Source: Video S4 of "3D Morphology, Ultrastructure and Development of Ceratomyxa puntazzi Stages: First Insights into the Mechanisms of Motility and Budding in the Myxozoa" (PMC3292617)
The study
The authors examine Ceratomyxa puntazzi, a microscopic myxozoan parasite living in the bile of the sharpsnout seabream (Diplodus puntazzo). They combine live light microscopy, electron microscopy and confocal microscopy of stained, fixed parasites to study its form, development, movement and division.

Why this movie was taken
It is part of the description of live parasites at different developmental stages. It shows one sporogonic (spore-forming) stage, a pseudoplasmodium containing two spores; each spore of this species has two polar capsules. Fresh bile was placed on a slide under a coverslip and viewed by Nomarski differential interference contrast with a 100× objective. Single grey-scale panel, no fluorescent marker; the caption mentions no stain. No clock or scale bar is visible in the frames supplied, and the frame interval is not stated. The video was edited, so playback speed may not be real time.

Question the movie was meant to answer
How do the shape, surface and contents of a spore-containing parasite behave over time, and does it move?

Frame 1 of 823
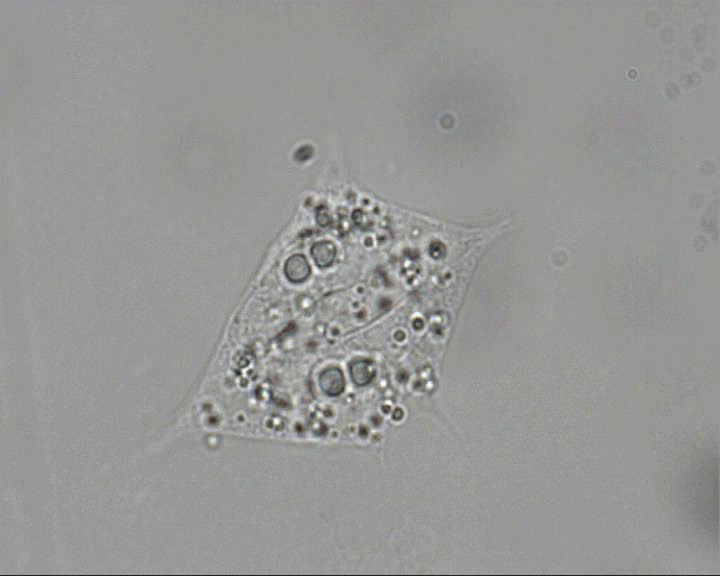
This is a single myxozoan pseudoplasmodium, a much-reduced relative of jellyfish living free in fish bile, near the end of its work of building spores. In myxozoans generally, one large outer cell encloses the sporogonic cells. These form each spore's shell valves, its infective sporoplasm and its polar capsules, which are homologous to cnidarian stinging capsules [PMC6134521] and hold a coiled, eversible tubule.

Two well-separated pairs of rounded, refractile polar capsules show that both spores already have their capsules. The fine curved lines between the pairs are probably valve margins, so the shells seem to be taking shape. Full maturity can't be judged here: in a related Ceratomyxa, capsules can be complete while the spore is still immature [PMC9841901]. The parent cytoplasm is packed, mainly around the periphery, with refractile granules that may be lipid droplets and vesicles, both of which that relative also contains.

The outer cell is spread into an angular shape, its nearly straight or inward-curving edges running to corners that taper into thin projections. That suggests a surface under tension, perhaps attached at those corners, although flattening under the coverslip could contribute. In blood stages of another myxozoan, surface movement stops when actin or myosin is inhibited [PMC5159882]. The movie now asks whether this surface extends, retracts and moves the parasite while it carries its spores; one frame cannot show that.

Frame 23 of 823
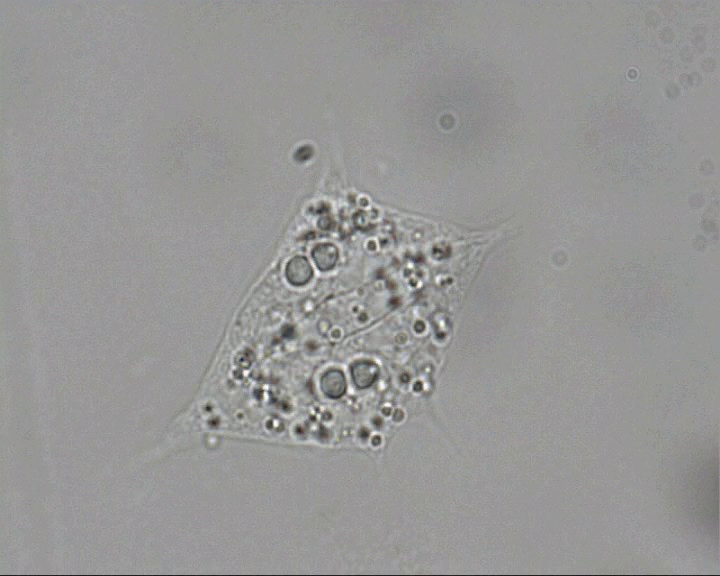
The pseudoplasmodium stays in place, but its interior is gently on the move. Both pairs of polar capsules and most granules creep less than a tenth of a capsule's width in the same oblique direction, away from the upper apex and slightly toward the right-hand side, while material on the slide stays put, so this is the parasite rather than the slide. Each capsule pair keeps its spacing, as expected if developing spores are carried as firm units in a softer cytoplasm.

The granules also shift slightly relative to one another, and several pass into or out of focus, so they are moving in depth as well. Slow cytoplasmic flow, perhaps driven by cortical contraction, with some Brownian jostling, would explain this.

At the upper apex the granules draw back with the rest of the contents, and fine projections now stand out more clearly, including a long faint one already present at the start. The lateral corners hold their outlines. That fits anchored corners with a pliable body between them, but attachment is still unproven. There is no locomotion yet.

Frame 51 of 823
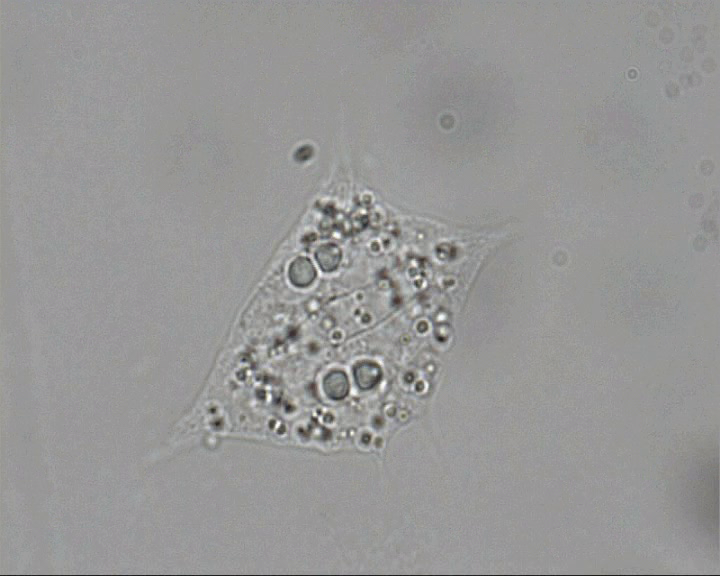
The pseudoplasmodium keeps its stretched outline and stays in place, while its contents creep on slowly. Both capsule pairs shift by roughly an eighth of a capsule's width, mostly toward the right-hand side of the cell, against slide material that stays still. The downward part of the earlier oblique creep continues, but the sideways part has grown, so the flow is turning rather than reversing. Local shifts in cortical tension or cytoplasmic flow would explain such a gradual turn. The capsule spacing again holds, so each pair still moves as a unit.

Granules near the left margin and upper apex regroup and change focus, showing that the cytoplasm around the spores remains fluid.

At the upper apex, the long faint projection swings sideways, toward the upper-right corner, by about a third of a capsule's width. It was already this long before, so this is bending or carriage by a moving cortex rather than new extension. The two long lateral corners barely change, so the body is deforming between them without any net locomotion.

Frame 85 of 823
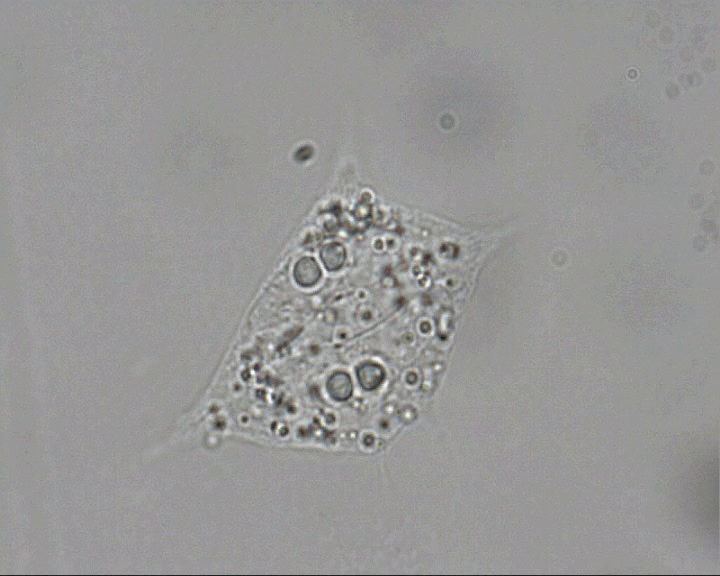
The pseudoplasmodium is now remodelling its edge while its contents keep creeping toward the right-hand side. Both capsule pairs continue that way, the upper one slightly farther, while their internal spacing holds, so the two spores seem to be carried semi-independently in a soft cytoplasm. The left margin draws in a little, and on the lower right the cytoplasm fills a small notch, leaving a smoother edge. Local cortical contraction pushing fluid cytoplasm across the cell would probably produce this pairing.

At the upper apex, the tuft of fine projections keeps leaning toward the upper-right corner. It seems to gain a blunt tip, but this is a small free particle drifting through the bile across the tuft, from right to left, so the projections need not have merged. The parasite's contents creep the opposite way, so this weak drift is not what carries them. A fine thread on the lower right also fades, by retraction or by tilting out of the plane, while the one at the bottom corner persists.

The long lateral corners stay nearly fixed, so the surface is active without carrying the parasite anywhere.

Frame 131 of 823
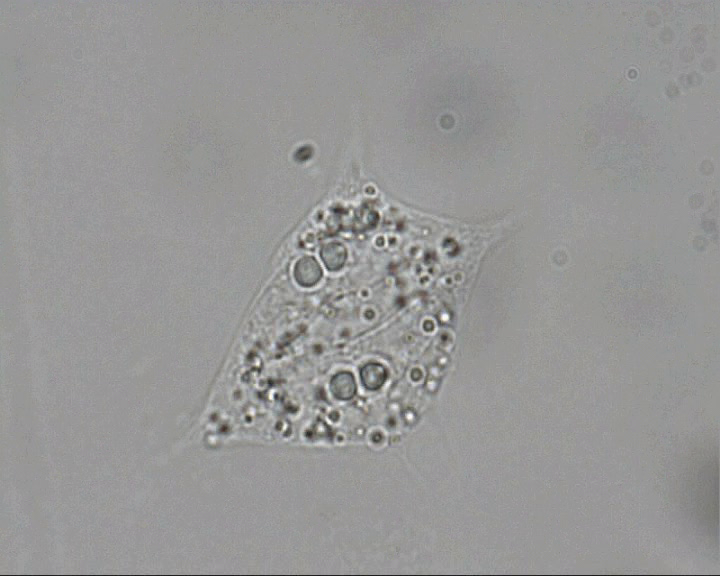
The pseudoplasmodium is now shifting its contents regionally, with most of the movement in its lower half. The lower capsule pair and neighbouring granules creep toward the right-hand margin, while the upper pair stays almost still. This reverses which spore moves more and strengthens the idea that the two are carried semi-independently. The lower-right margin rounds outward as the bottom edge flattens and draws up slightly, so cytoplasm is probably being squeezed sideways by local cortical contraction.

The fine thread at the bottom corner moves with that margin, its base sliding to the right by about a capsule's width and its shaft swinging from nearly vertical to oblique. This makes it look like a flexible projection rooted in a mobile cortex rather than a fixed anchor. The flank thread on the lower right also shows again beside it.

At the upper apex, the drifting particle clears the tuft and passes to its left, leaving several fine projections and the long one, which has swung a little farther to the right. The lateral corners still largely hold, and the parasite has not travelled.

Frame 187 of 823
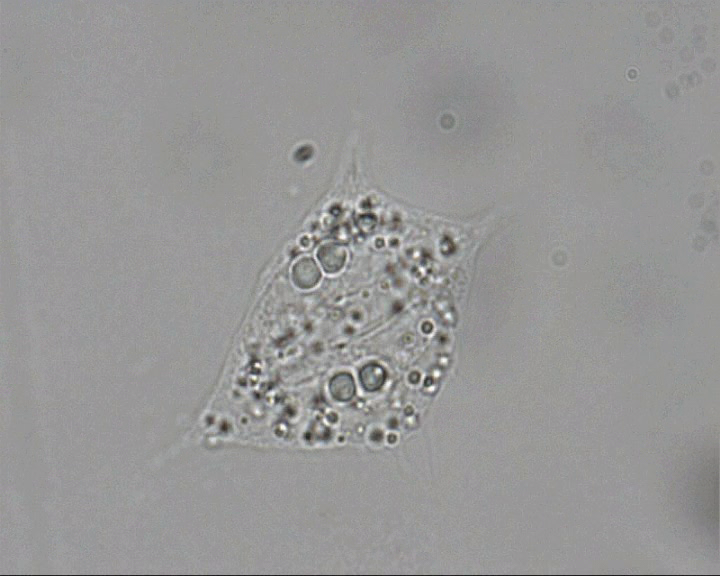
The pseudoplasmodium has stopped pushing its contents to the right and is instead reshaping its corners and surface threads. Both capsule pairs slip back very slightly, by far less than a capsule's width, so the earlier drift was not sustained transport of the spores.

The upper-right corner draws in a little, its neighbouring margin curving inward. At the upper apex, granules sit lower while clear cytoplasm and fine projections form a narrower, sharper peak. Local cortical contraction probably expels granules from these corners, leaving a granule-poor, perhaps actin-rich edge. This weakens the idea that the upper-right corner is a fixed anchor; the lower-left one still holds.

On the lower right, the flank thread is sharp early on, then its base slides down the margin toward the bottom thread and it fades, as expected for a projection carried by a moving cortex. The presumed valve lines fade and the upper capsules' dark rims soften, while material on the slide keeps the same sharpness. The spores, or the body around them, are therefore probably shifting or tilting in depth. There is still no locomotion.

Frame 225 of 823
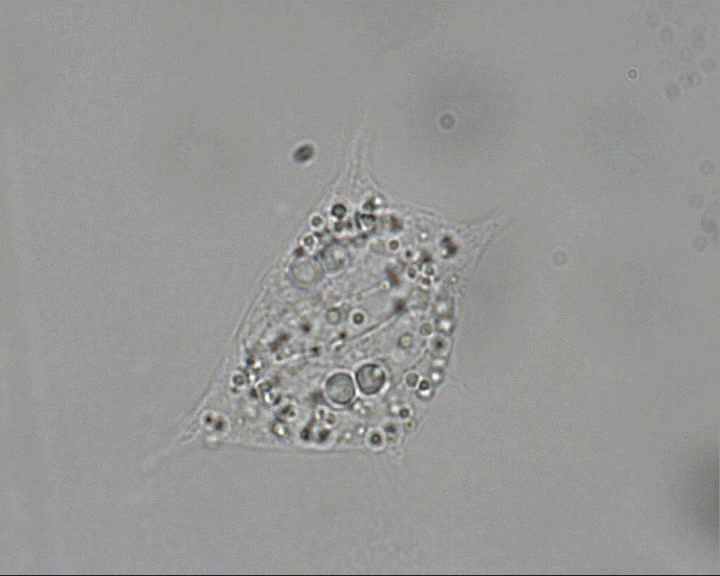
The pseudoplasmodium's lower half relaxes slightly back from the right-hand margin: the lower capsule pair and neighbouring granules creep back together by a small fraction of a capsule's width, while the upper pair barely shifts sideways. Again the two spores move semi-independently, probably as local cortical tension eases and cytoplasm flows back.

In the last few frames, the upper capsules blur while the lower pair stays crisp, granules across the cell sharpen or fade at once, and material on the slide changes with them. This is therefore a refocus, not loss of the capsules, and it shows that the two spores' capsules lie at different depths. The presumed valve lines sharpen again with it.

The lower-right threads shorten to a stub before the focus changes, so retraction there is plausible. Finer strands that then appear beside the stub may simply have come into the new plane. The same applies to the two long prongs into which the apical peak seems to open. The parasite still has not travelled.

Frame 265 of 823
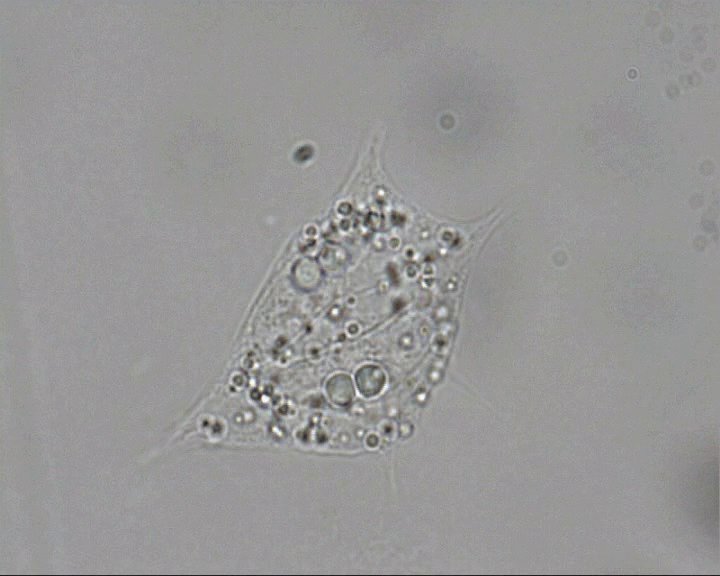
The pseudoplasmodium is now working mainly at its edge, while both spores stay almost still: neither capsule pair shifts noticeably, so the surface can remodel without dragging the spores along.

The apical prongs draw together into a narrower peak that leans toward the upper-right corner by roughly half a capsule's width. A few granules follow into its base, and the margin between the two corners curves inward more deeply. Local cortical tension, probably from actin and myosin, could pull these edges in while fluid cytoplasm is drawn along.

At the bottom corner, a short stub and the finer strands beside it converge into one steady thread nearly as long as those strands were, so this is gathering as much as extension. On the flank, another thread lengthens and then shortens again. The focus is still settling during the first half of the interval, so the early appearance of both is uncertain; the later shortening is a better sign of retraction or tilting.

Two granules midway between the spores shift in different directions, suggesting local flow or jostling rather than bulk streaming. The lower-left corner holds, and there is still no locomotion.

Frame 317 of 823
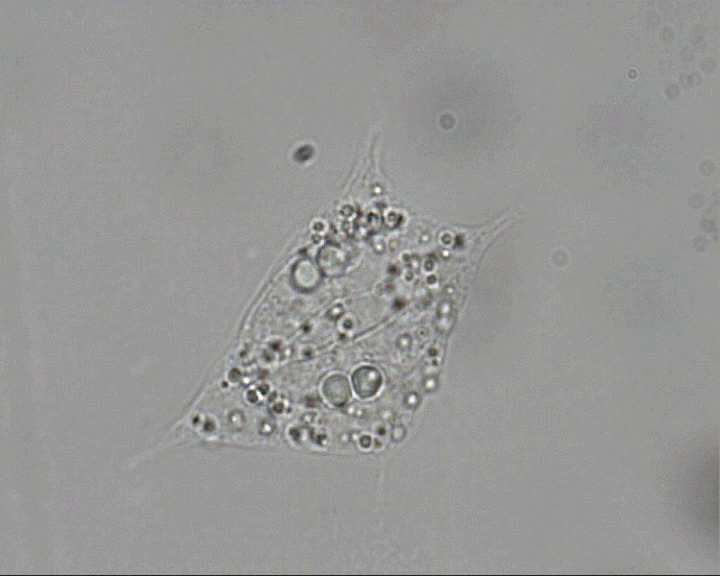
The pseudoplasmodium's lower half is now flowing toward the lower-left corner, the cytoplasm of the outer cell moving more than the spores it surrounds. Granules along the lower-right margin, the bottom edge and the lower-left corner shift that way by roughly a quarter of a capsule's width. The lower capsules move only about a tenth, and the upper pair hardly at all. Peripheral cytoplasm probably slides past the bulkier, stiffer spores as the lower-right cortex contracts, since that flank draws inward.

At the same time the upper-right corner lengthens outward into a finer tip, reversing its earlier withdrawal, and the lower-left tip reaches slightly farther. Both corners can therefore remodel, probably through actin, rather than acting as fixed anchors.

The flank thread fades from view late on, while the bottom thread persists faintly, its base carried left with the margin. Retraction is possible, but some granules change focus too. The body elongates slightly, still without clear locomotion.

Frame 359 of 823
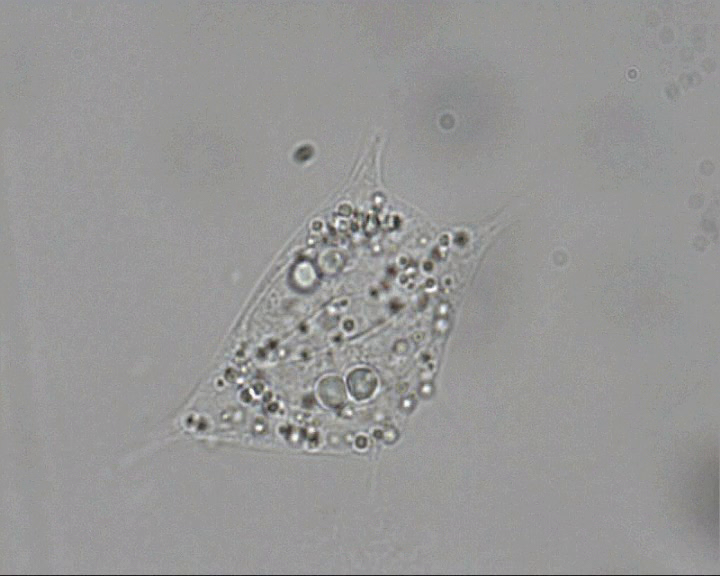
The pseudoplasmodium's lower half keeps flowing toward the lower-left corner. Granules along the bottom edge and in that corner shift by roughly a quarter of a capsule's width, while the lower capsules move about half as far and the upper pair stays almost still. Outer cytoplasm again outruns the stiffer spores, so this is a sustained local flow rather than jostling.

The lower-left projection also seems to reach slightly farther, as the opposite upper-right tip frays into fainter, shorter strands. At the apex, the foremost granule sinks back by about a third of a capsule's width, leaving clear cytoplasm below the narrow prongs. Cortical contraction on the upper side could be pushing fluid toward the extending corner, a plausible beginning of polarised movement, but the body has not travelled.

The bottom thread persists, its base still carried left with the margin. One upper capsule dims while its partner's rim darkens and the lower pair stays crisp. Material on the slide keeps its sharpness, so this is not a refocus: the upper spore is probably tilting, its two capsules moving differently in depth.

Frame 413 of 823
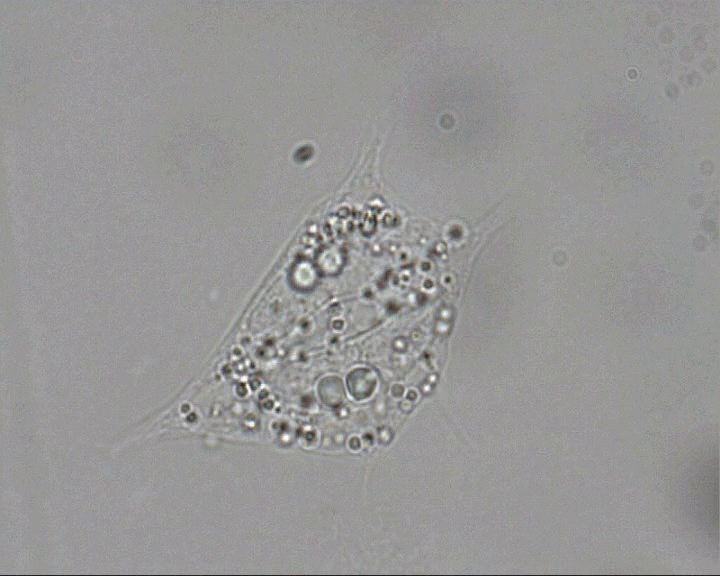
The pseudoplasmodium keeps sending cytoplasm toward its lower-left corner, but now neither spore follows: both capsule pairs stay put while granules along the bottom and in that corner shift by roughly a quarter of a capsule's width. Two granules between the spores also creep left, so flow reaches the interior. The stationary spores strengthen the idea that fluid outer cytoplasm slips around stiffer bodies.

The lower-left projection swings upward and broadens into separate strands, and granules at its base swing with it. This corner is remodelling rather than clearly advancing. The upper-right tip also splits into two strands, so protrusive activity, probably actin-based, continues at both ends without locomotion.

The second upper capsule gradually gains the dark rim and bright centre its partner already had, while the lower pair stays crisp. That favours slight tilting of the upper spore over a general refocus. The flank thread reappears on the lower right, by re-extending or swinging into focus; the bottom thread's base continues leftward with the margin.

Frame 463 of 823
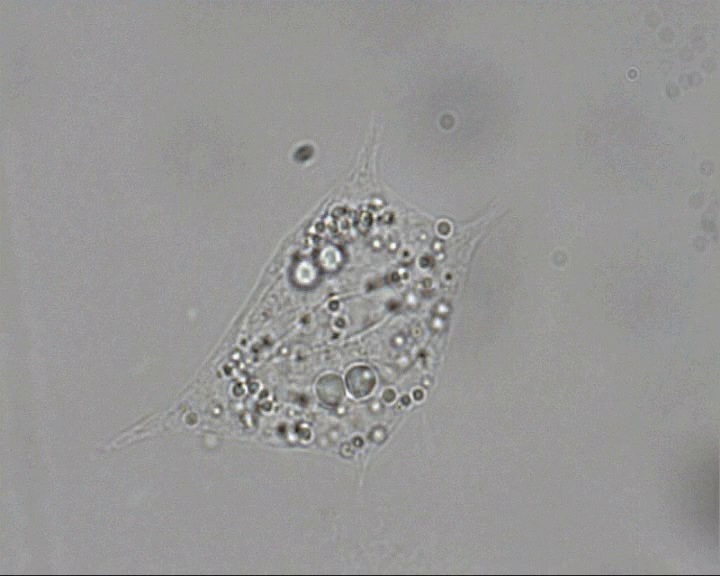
The pseudoplasmodium now draws its surface in between several points and sharpens those points, while both spores stay almost still. The lower-left corner, recently split into strands, gathers into one tapered projection reaching about a third to half a capsule's width farther. Granules behind it shift only slightly, so this extension probably depends more on local actin reorganisation than on a continued push of cytoplasm.

At the bottom, the cortex pulls out into a small pointed cone where the thread was rooted. Nearby granules slide left toward its base and the thread's faint outer part shortens, suggesting that threads and broader corners can grade into one another. The lower-right flank flattens inward, swinging its thread from oblique to nearly vertical, as expected for a flexible projection carried by a contracting cortex.

The granule beside the upper-right corner also moves inward by about a third of a capsule's width, although the corner's strands persist. The upper capsules keep their bright centres, so no further tilting is evident. Despite this activity, the parasite has not travelled.

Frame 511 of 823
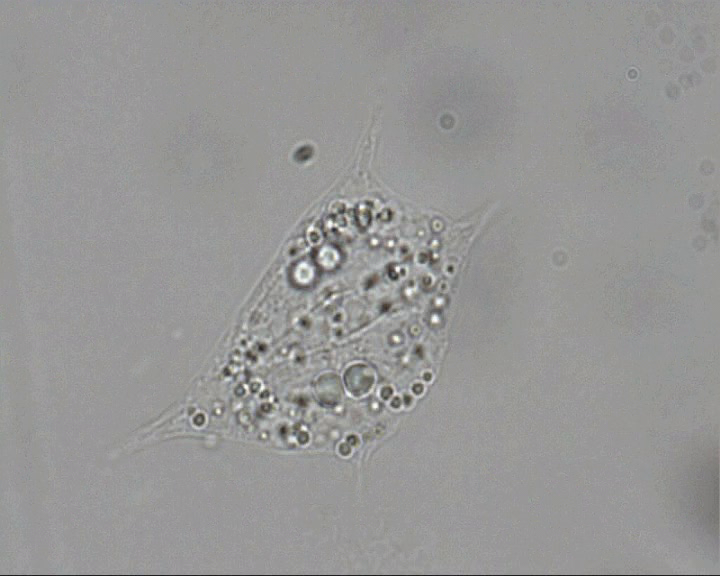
The pseudoplasmodium is now drawing in its two lateral corners while its upper apex reaches out, so the protrusions change independently rather than pushing in one direction. The lower-left projection, which had just lengthened, shortens by roughly a third of a capsule's width and broadens at its base, mostly late in the interval. A granule there slides back toward the body, as if local cortical contraction were returning cytoplasm. The upper-right tip also withdraws slightly. The apical prongs meanwhile close into a slender spire about a third of a capsule's width longer, above a narrowed, granule-free neck, probably through actin bundling, though the tip could have tilted into the plane.

Both capsule pairs stay almost still. Along the lower-right margin, granules form a beaded row against the cortex as others fade from view, suggesting movement in depth around the lower spore. One lower capsule's rim softens while its partner stays crisp. Because the focal plane holds against the slide, slight tilting of the lower spore is the likelier cause. The flank thread also fades. The earlier flow toward the lower left has not become locomotion.

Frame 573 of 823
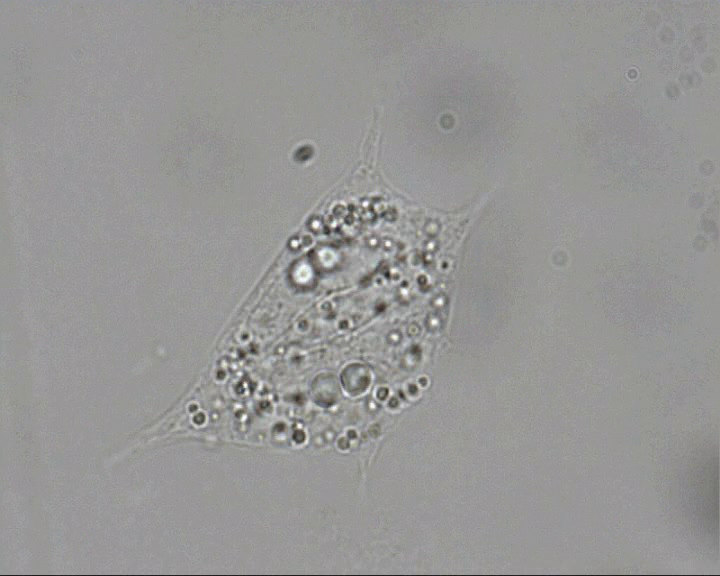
The pseudoplasmodium is tightening its lower-right and bottom surface again, moving cytoplasm slightly back toward the body's interior and left side. The bottom edge rises with its granules, and the beaded row beside the lower spore slides inward. The lower capsules follow by only about a tenth of a capsule's width, while the upper pair barely moves. A local cortical contraction would explain this pattern. It leaves the bottom projection standing out on a longer, forked base, so part of its apparent growth may be the body withdrawing around it.

Between the spores, two neighbouring granules separate early, in different directions, then largely settle. Local flow or brief active transport is likelier than bulk streaming, though they may also move in depth.

The apical spire opens near its base into two strands, so the earlier closure was reversible. The upper-right tip swings upward and narrows, while the lower-left projection stays extended. The parasite reshapes continually but has not travelled.

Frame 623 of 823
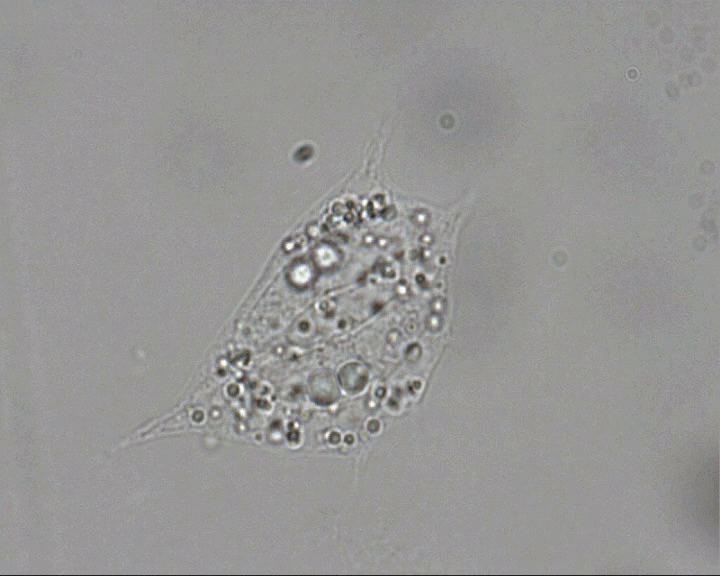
The pseudoplasmodium is now drawing in its upper end, with the strongest retraction on its upper-right side. That corner's tip withdraws by more than half a capsule's width, and the granule just inside it slides inward and toward the apex. The apical spire leans sideways as it splits into shorter strands. A local increase in cortical tension, probably actomyosin-based, could link these changes, although some faint tips may simply tilt out of the plane. The lower-left projection does not join in: its shaft narrows and its end frays into two fine tips that reach slightly farther, so retraction is confined to part of the surface.

The bottom thread shortens as its base moves left by about a quarter of a capsule's width, and nearby granules follow. The lower-right flank smooths as its outermost beaded granules edge inward, fitting a moving cortex that carries its projections along.

Both capsule pairs shift left by less than a tenth of a capsule's width, so the spores remain buffered from this surface activity. The lower capsules' rims soften while the upper pair brightens further, with the focal plane unchanged, so both spores are probably shifting or tilting in depth. The body is not displaced.

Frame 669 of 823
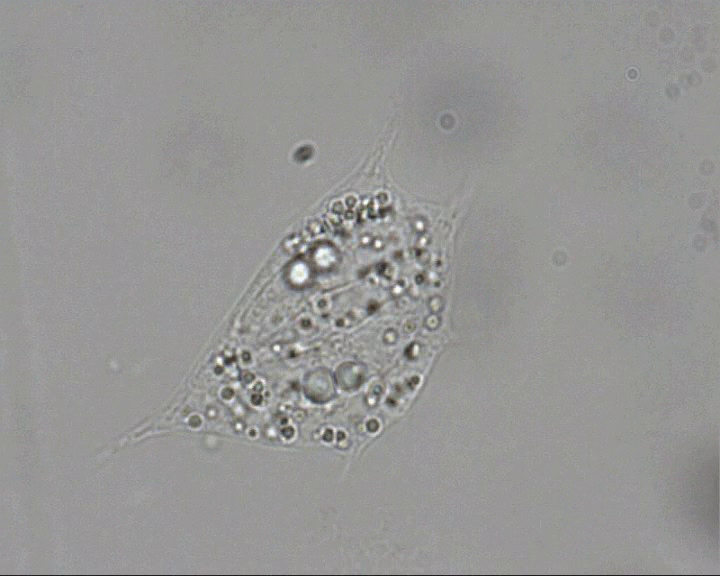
The pseudoplasmodium stops retracting at its upper-right side and begins to reach out again, while the lower cytoplasm keeps flowing left. The upper-right corner regains faint strands, and the lower-left tip reaches slightly farther. The apical strands spread at their base and swing toward the upper-right corner by roughly a third of a capsule's width, without clearly lengthening. The quick turn at the upper-right corner points to repeated actin-based extension and withdrawal rather than sustained compaction, though the faintest ends are hard to follow.

Granules along the bottom move left by about a fifth of a capsule's width, and the thread's base travels with them, by up to a third. The lower capsules follow by less, while the upper pair barely moves. The lower-right flank straightens, leaving a slight point above it, as local cortical contraction would produce.

Near the lower-left corner, clustered granules separate midway through the interval, probably through local flow and movement in depth. Just inside the upper-right corner, a granule sinks inward, leaving clearer cytoplasm behind. The body still has not travelled.

